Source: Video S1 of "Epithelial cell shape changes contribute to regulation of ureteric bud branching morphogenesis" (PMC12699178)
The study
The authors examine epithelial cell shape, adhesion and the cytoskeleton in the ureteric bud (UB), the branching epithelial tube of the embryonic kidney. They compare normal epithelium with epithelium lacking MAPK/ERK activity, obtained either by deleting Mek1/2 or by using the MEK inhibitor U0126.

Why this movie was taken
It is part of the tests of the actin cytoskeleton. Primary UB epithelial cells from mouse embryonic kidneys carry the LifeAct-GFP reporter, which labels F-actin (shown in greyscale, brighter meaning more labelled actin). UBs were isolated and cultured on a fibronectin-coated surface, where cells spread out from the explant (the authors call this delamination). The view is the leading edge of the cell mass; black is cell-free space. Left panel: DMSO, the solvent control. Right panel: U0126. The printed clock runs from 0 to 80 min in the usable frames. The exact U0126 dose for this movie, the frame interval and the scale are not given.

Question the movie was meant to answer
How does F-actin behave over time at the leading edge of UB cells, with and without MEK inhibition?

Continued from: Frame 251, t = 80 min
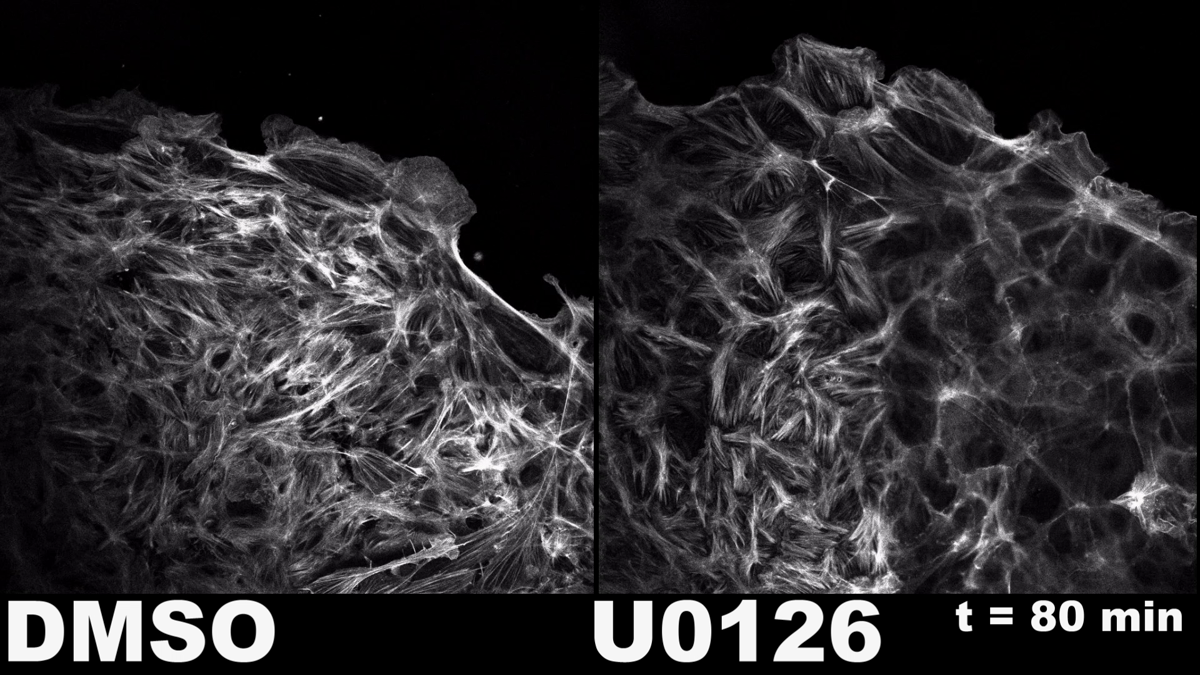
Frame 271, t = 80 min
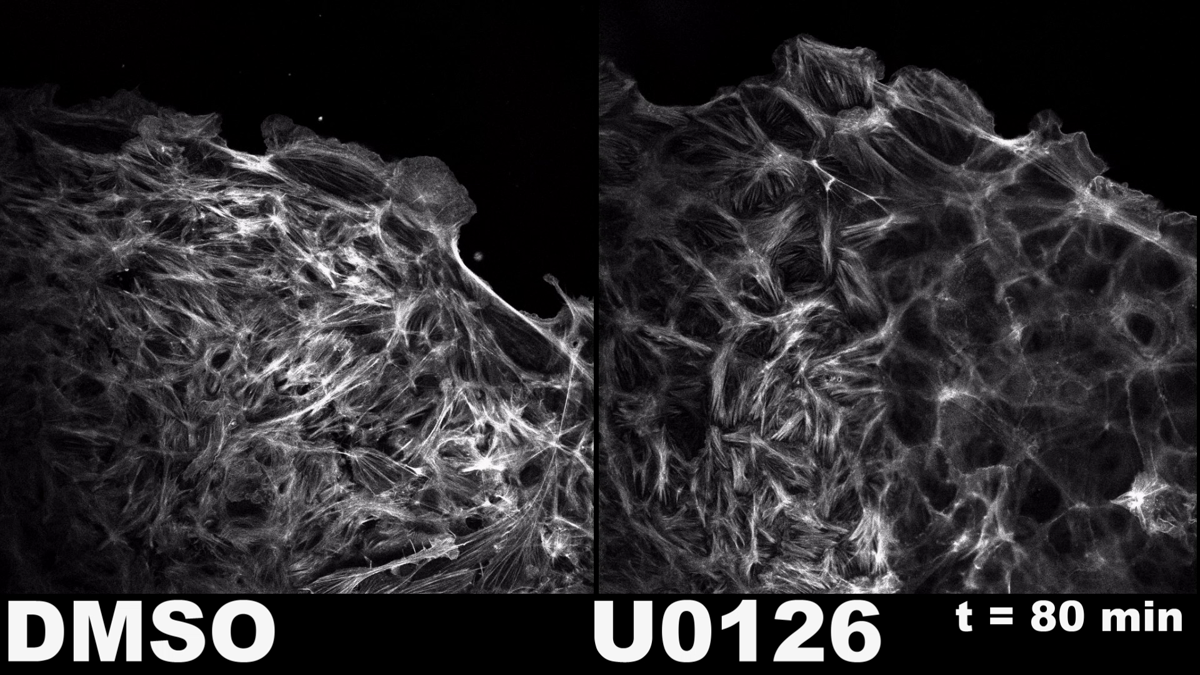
The cells show no change in either condition, and the clock still reads 80 min, so this is the same moment held on screen; it says nothing about actin stability or the effect of U0126.

The held image does show how the DMSO front cell behind the tightened cable is loaded. The cable is thickest at the base of the large lamellipodium and thins along the margin, and the elongated cell behind it carries only fine fibres roughly parallel to it, so most of the pull there is probably borne by this edge bundle. Within the lamellipodium, a small star of fibres sits in the even actin haze, perhaps an early adhesion or a local actin aster.

The U0126 margin also has a smooth, concave stretch between protrusions, lined by a dimmer actin band. Edge tension therefore probably persists under MEK inhibition, but brightness cannot be compared as force between separate cultures.

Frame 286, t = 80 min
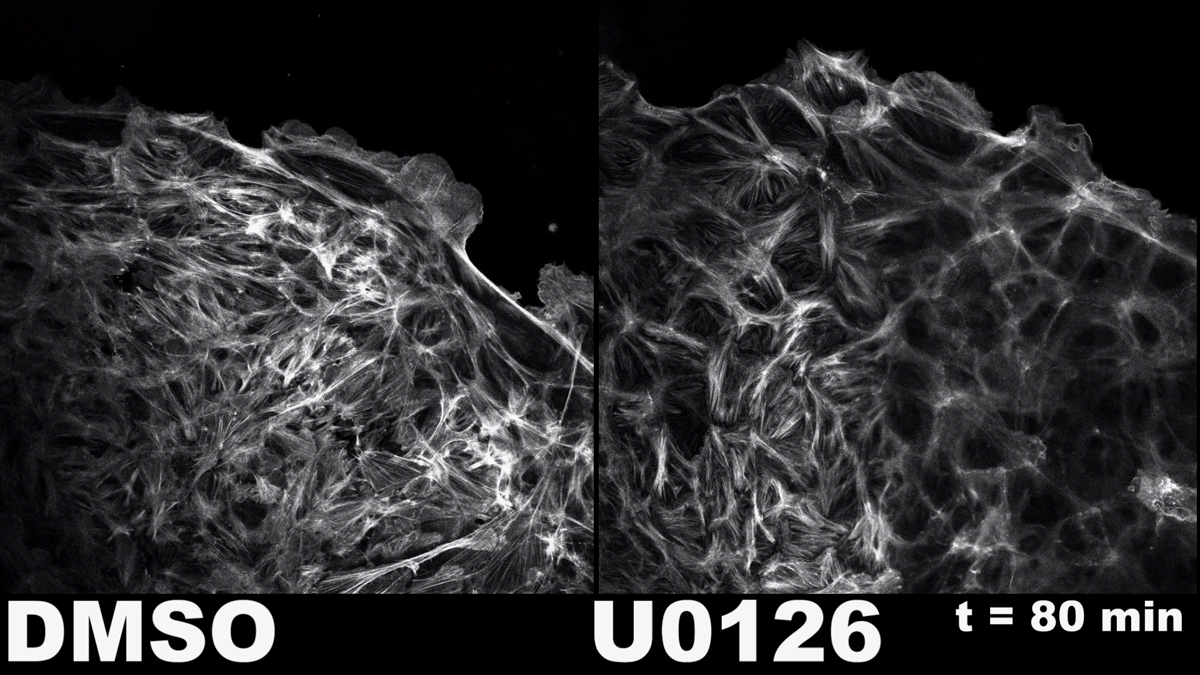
The DMSO front is starting to protrude again where a protrusion had just failed. A broad, ruffled lamellipodium with a toothed edge now occupies the site of the curled stalk, so that retraction was local and temporary, probably followed by renewed Arp2/3-driven branching. The large lamellipodium also reaches slightly farther out, in two lobes. Between them the concave edge has straightened into a long, taut bundle, and the cable farther back along the margin is more continuous, as if tension were spread over more cells. Deeper in, the space where the gap lay is now covered by actin-rich cells. The fan-shaped cell keeps its fibres, with a small, ragged dark area at its apex, on the side away from the former gap, perhaps where a contact has pulled open.

In U0126, one broad lamellipodium has narrowed to a fibre-rich point while another widens and ruffles. The thin, branched strand has shrunk to a bright spot, consistent with a retracting process. The compact cluster has lost its long spike and shrunk further, with a ruffled rim, so its retraction continues. Many stress-fibre patches persist, and the thick actin ring is blurred and partly open. The clock still reads 80 min, but at the regular image spacing this is probably about 88 min.

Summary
Ureteric bud cells on fibronectin push forward with branched-actin lamellipodia, pull on the matrix through stress fibres, and share tension along a marginal actin cable, probably contractile. The movie consists of twelve held images about 8 min apart, so the last, still labelled 80 min, is probably from about 88 min. Both sheets reshape lamellipodia at every step. The DMSO margin moves outward steadily, by about a sixth of the field's height in all, and cells behind it shift the same way while debris in the free space mostly keeps its place, so drift does not explain it. The U0126 margin gains only about a fiftieth.

In DMSO, a smooth, rounded lamellipodium appears by 40 min and spreads by 48 min as the cable behind it splays; by 80 min the edge beside it is taut and concave. A gap in the DMSO sheet fills unevenly, mostly between 48 and 64 min, and has largely closed by 72 min. In U0126, the fading of thick actin bands by 16 min came with a graded brightness change across the field, so it is probably a focal effect. A wide cell that appears among the packed U0126 cells at 64 min has contracted to a compact cluster by 80 min.

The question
F-actin is dynamic at both leading edges: lamellipodia extend, ruffle and retract, while the cables outlast individual protrusions (0 to 88 min). MEK inhibition abolishes none of these structures. Two differences stand out. The DMSO front advances about nine times as far as the U0126 front. And in each 8 min step nearly all U0126 stress-fibre patches are found again in place, whereas only about a third of DMSO patches remain recognisable. The packed U0126 cells lie between. This fits slower remodelling of adhesion-linked actin without MEK activity, but cells that move less would also keep their patterns. One field per condition, with different starting shapes and uncertain focus, cannot measure filament turnover or show that U0126 caused the differences.

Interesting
1. U0126 cells protrude with little lasting advance (0 to 88 min). ERK activity may help convert lamellipodia into new adhesion and forward traction; earlier work found that ureteric bud cells lacking Mek1/2 spread poorly and have large focal adhesions (PMC3945187). Confidence in the difference in this field is high, in the cause low. Test: track many margins with paxillin imaging, traction measurements and drug washout.

2. U0126 stress-fibre patches hold their places beside packed cells with thin, changing borders, a division already present at 0 min. The patches could sit on long-lived adhesions, or simply under stationary cells; the boundary could reflect crowding, tissue thickness or focus. Confidence in the persistence is high, in its meaning low. Test: photobleaching of actin and paxillin, with z-stacks for E-cadherin, phospho-myosin and phospho-ERK.

3. A wide cell among the packed U0126 cells (64 min) becomes a spiky star (72 min), then a compact, shrinking cluster (80 to 88 min). This could be a cryptic lamellipodium retracting, a cell moving over its neighbours, or early extrusion. Confidence is low, as it is one cell at the edge of the view. Test: mosaic membrane labelling with faster three-dimensional imaging and a caspase reporter, in both conditions.

